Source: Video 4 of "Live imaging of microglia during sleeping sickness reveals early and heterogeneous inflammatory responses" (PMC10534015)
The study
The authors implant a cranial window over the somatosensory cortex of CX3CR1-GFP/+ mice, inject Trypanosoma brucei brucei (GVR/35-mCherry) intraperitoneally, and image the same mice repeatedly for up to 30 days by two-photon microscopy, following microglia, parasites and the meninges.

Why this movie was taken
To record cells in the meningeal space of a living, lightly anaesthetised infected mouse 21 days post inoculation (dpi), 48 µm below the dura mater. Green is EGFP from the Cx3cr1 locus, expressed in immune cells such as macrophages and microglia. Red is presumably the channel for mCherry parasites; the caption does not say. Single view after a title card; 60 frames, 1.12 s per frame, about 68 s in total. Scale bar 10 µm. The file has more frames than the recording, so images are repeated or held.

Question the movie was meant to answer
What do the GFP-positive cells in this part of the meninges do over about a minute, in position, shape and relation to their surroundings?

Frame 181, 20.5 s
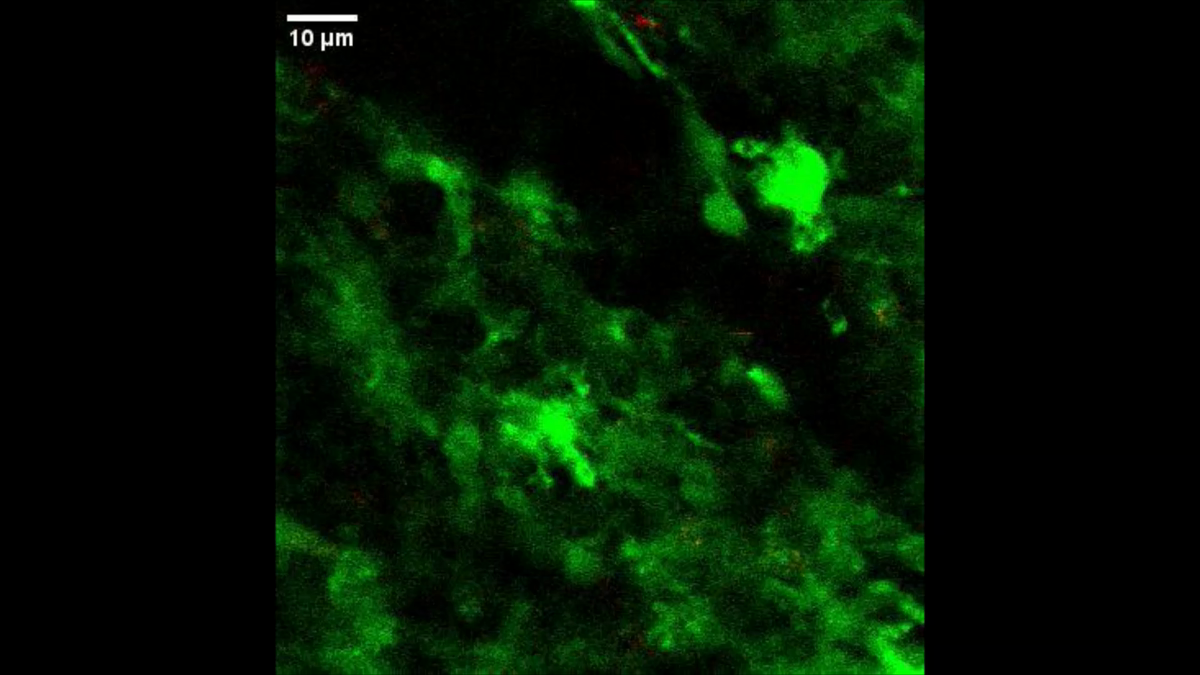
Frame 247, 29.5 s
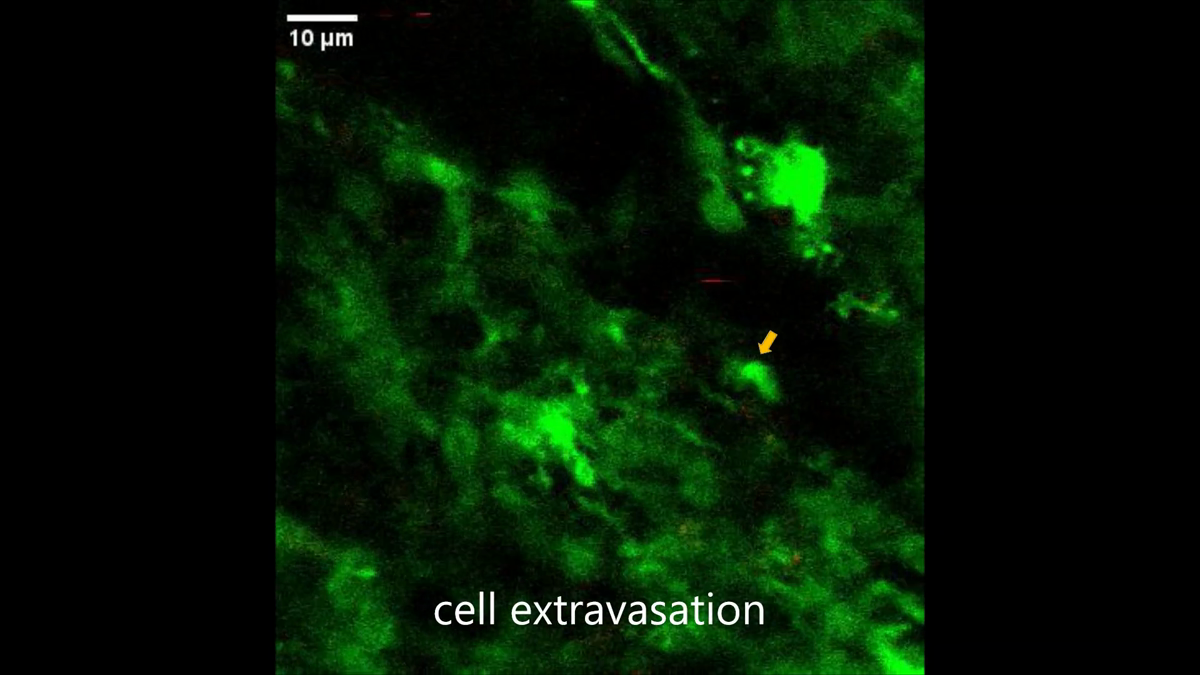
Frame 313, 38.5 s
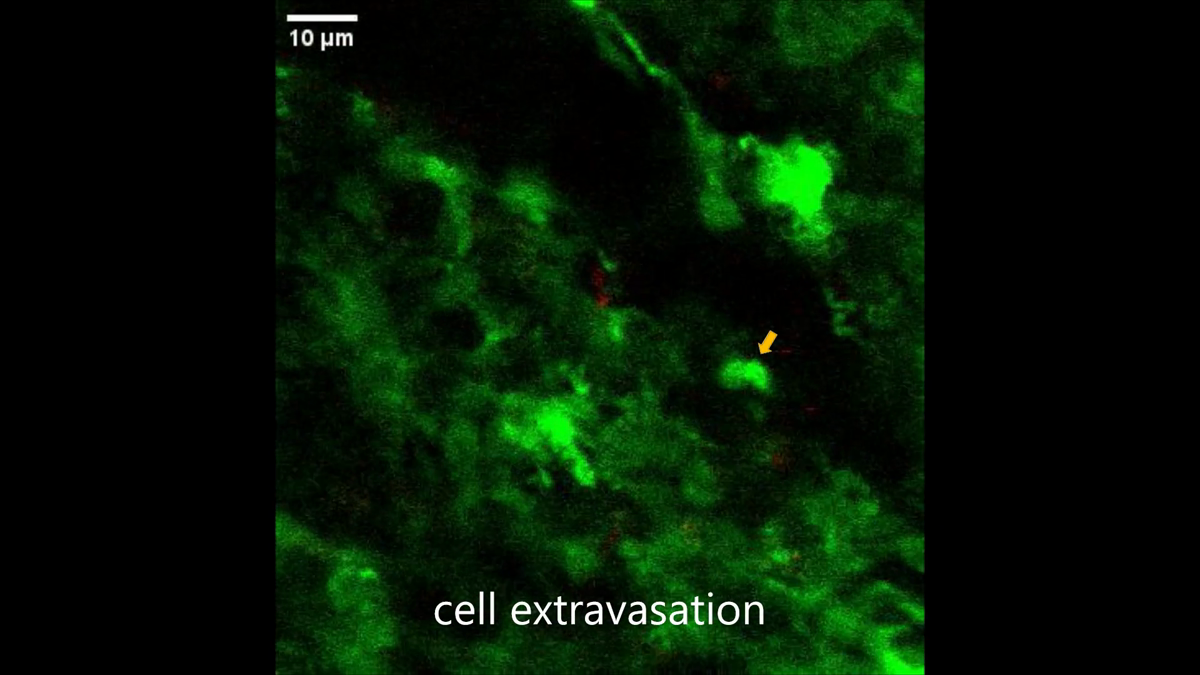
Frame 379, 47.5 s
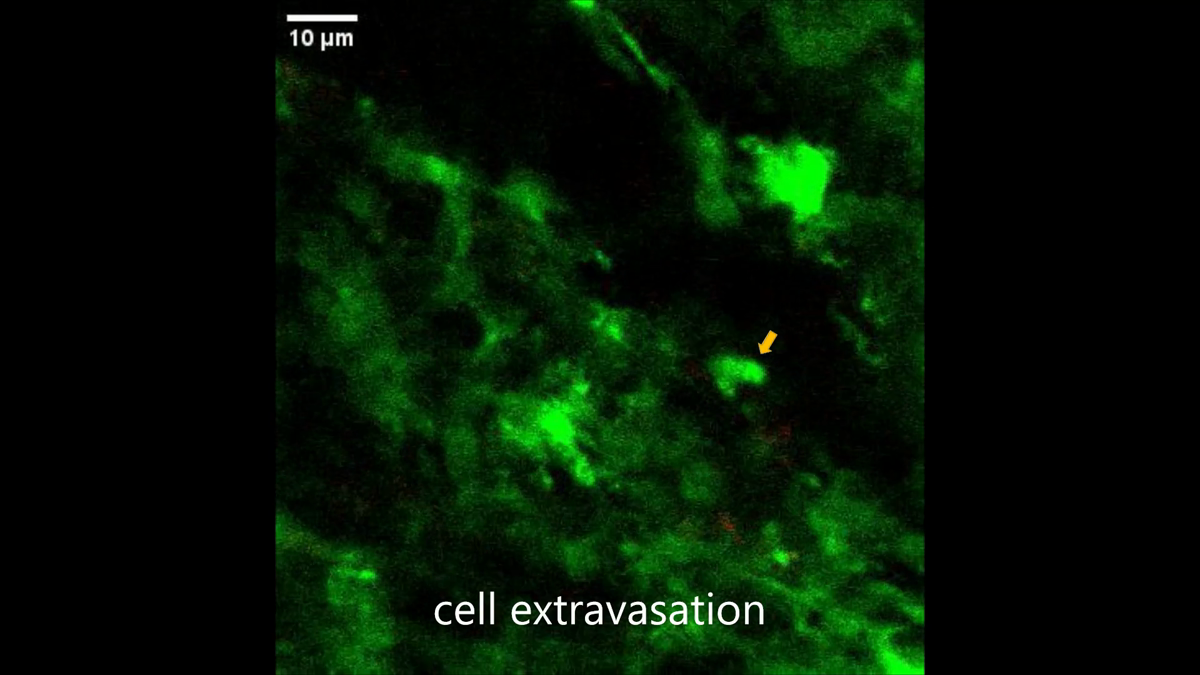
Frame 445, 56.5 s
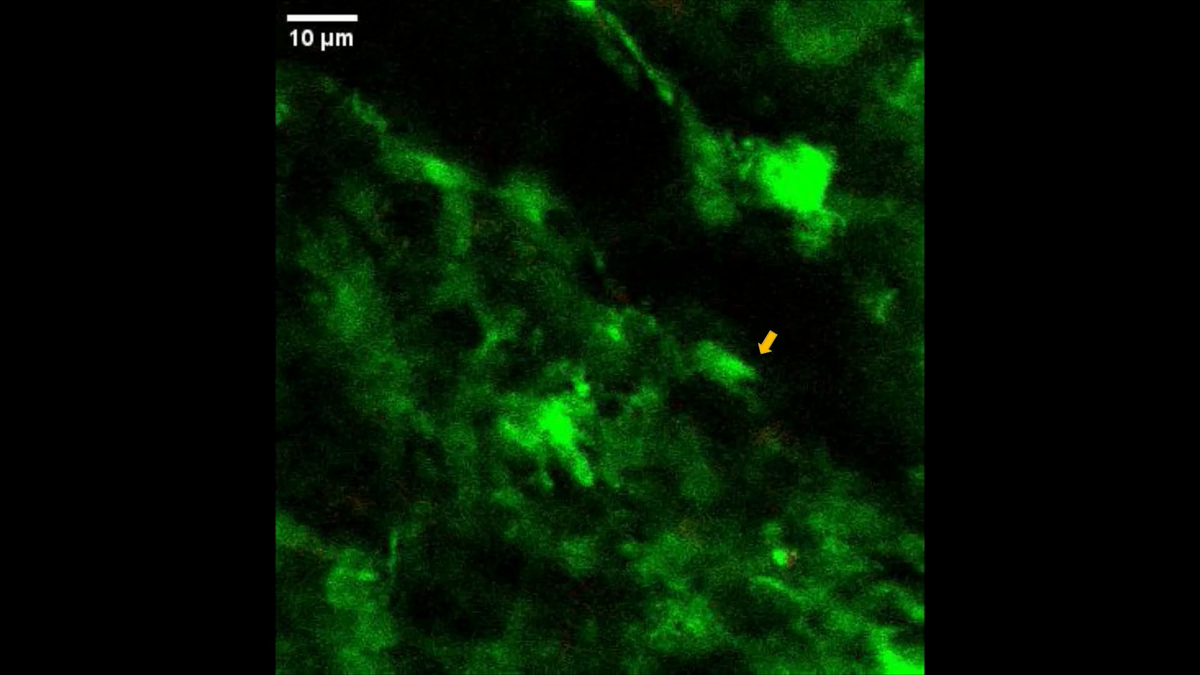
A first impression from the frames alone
Thin, wavy EGFP-channel strands change form every second, while most carry little mCherry signal. Seen: curled, hooked or branched strands several micrometres long change shape or position from one recorded image to the next (far edge of the band at 23.2-36.9 s, around the arrowed cell at 44.7-47.5 s and 58.2 s, far edge at 62.1-64.0 s). Known: host process ruffling usually takes many seconds, whereas trypanosomes beat several times a second. Inference: these may be trypanosomes visible in the EGFP channel, through autofluorescence, poor mCherry labelling or acquired host EGFP. They could also be host membrane tethers or shed EGFP-positive membrane shaken by parasites or flow. Any of these would matter for interpreting two-colour images of infected meninges.

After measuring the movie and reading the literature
Fast-changing green threads in infected brain coverings
In the brain coverings of one mouse with sleeping sickness, thin green threads change shape within about a second; their colour is nearer to host immune cells than to the labelled parasites, but what they are and what moves them is not settled.

The observation holds; the cause does not follow from it. No uninfected movie, spectrum or fast volume exists here, and the one direct test of parasite involvement that could be run was negative.

The file contains about 59 recorded images, 1.12 s apart. Along the far edge of the dark band, a fixed threshold finds 88 strand-like objects in 47 of 59 images, about 4 µm long and 1.1 µm wide. Close-ups show hooks, strings and branches that alter form between images, some keeping their place for a few images. Two other edge windows give 20 and 26 objects; the empty band and one tissue window none, but two other tissue windows 11 and 22. Drift is at most half a pixel. Some waviness may be line-scan distortion.

Identity: the first reader proposed green-visible trypanosomes, or host tethers and shed membrane. Strand red-to-green is low, median 0.144, and labelled parasites in Videos 1 and 2 (290 and 658 detections) carry almost no green. That speaks against general autofluorescence of parasites. Yet at matched brightness strands are slightly redder than host cells (0.080-0.102), and 63 of 88 lie more than 5 µm from the macrophage; only 22 lie within 2 µm. Host membrane remains most likely, about 75%. A green, mCherry-poor parasite population remains possible, about 18%.

Mover: across the whole field, places of fast green change coincide with places visited by red objects, and red objects lie nearer moving green than in time-shifted images; the spatial link weakens but stays after allowing for the band edge. Strand by strand, however, 7 of 88 have red within 1 µm against 4.9 expected (p 0.26), and only 11 of 47 strand images contain red in the window. Within the far zone red does not predict rate of change. Elongated strands share an axis roughly along the band, which fits flow or edge-bound processes. Parasite jostling, flow and active or focus-related change are therefore close rivals.

Repetition in the other three movies is not testable.

The source uses this movie for diapedesis; Figures 6 and 7 and the supplement do not show the threads. The nearest opened paper, PMC4400075, shows dendritic-cell process motion and trypanosomes in mouse dura. What is left as new is the second-scale threads themselves, in one mouse and one plane, within a short open-access search. The practical lesson is limited: fast, thin and curled does not by itself identify a parasite in this green channel.

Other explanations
1. Host strands moved by blood or pulsing fluid (25%). For: strands line a dark band with one-line red streaks, and 62 elongated strands share a preferred axis about 32 degrees from vertical (axial order 0.33, approximate p 0.001), roughly along the band. I had earlier judged by eye that no direction was preferred; this corrects it. Against: surrounding tissue hardly moves; an edge-bound process would also align.
2. Active ruffles, filopodia or focus change (20%). For: weak red link; strand area fading over time; macrophage margins change too. Against: whole hooks alter in 1.1 s, faster than ruffling usually is (established knowledge).
3. Trypanosomes seen in green with little mCherry (18%). For: size and curled shape, most strands unattached, slight extra red. Against: labelled parasites in Videos 1-2, and most red objects here (median G/R 0.15), show little green, so a separate population is needed. General autofluorescence of labelled parasites is not supported at these display settings.
4. Shed host fragments (5%): would fit unattached pieces; recurring position argues for anchoring.
5. Imaging artefact (<2%). The excitation used for this movie is not stated in the passages read (EGFP 900 nm, mCherry 800 nm in Methods).

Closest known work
Nearest: PMC4400075 (passages opened), two-photon videos of T. brucei-infected mouse dura. Same parasite species and tissue; CD11c-EYFP dendritic cells constantly extend and retract processes; T-cell contact with trypanosomes lasts under a fraction of a second. Left as new: micrometre-thin green threads changing form at 1.1 s intervals in a CX3CR1-GFP mouse; no mechanism.
PMC3749981 (passages opened): GVR35-mCherry parasites motile in meninges; no host-thread motion found.
PMC6759355 (passages opened): T. carassii anchors to zebrafish cells by its posterior end, flagellum free to beat; shows the parasite, not host threads.
PMC8238505 (passages opened): motile T. carassii cannot be engulfed by innate cells; speaks against reading the green ring as engulfment.
PMC10534015 (opened): source. Search covered open-access titles and abstracts only.

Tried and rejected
- Parasites pulling strands, tested per strand: not above time-shifted chance at 1, 2, 3 or 5 µm (p 0.26-0.43).
- Strands as extensions of the one macrophage: shown for at most a minority (22 of 88 within 2 µm).
- Strand colour equal to host colour: rejected at matched brightness.
- Same-frame pixel correlation of green and red: raised in every region including empty band, so uninformative.
- Line-scan coherence and persistence (red near-edge 0.29, green 0.27): do not separate parasites from tethers.
- First row-jitter test spoiled by empty bands; repeat clean in 4 of 7.
- Videos 1-3 as repeats: unsuitable.

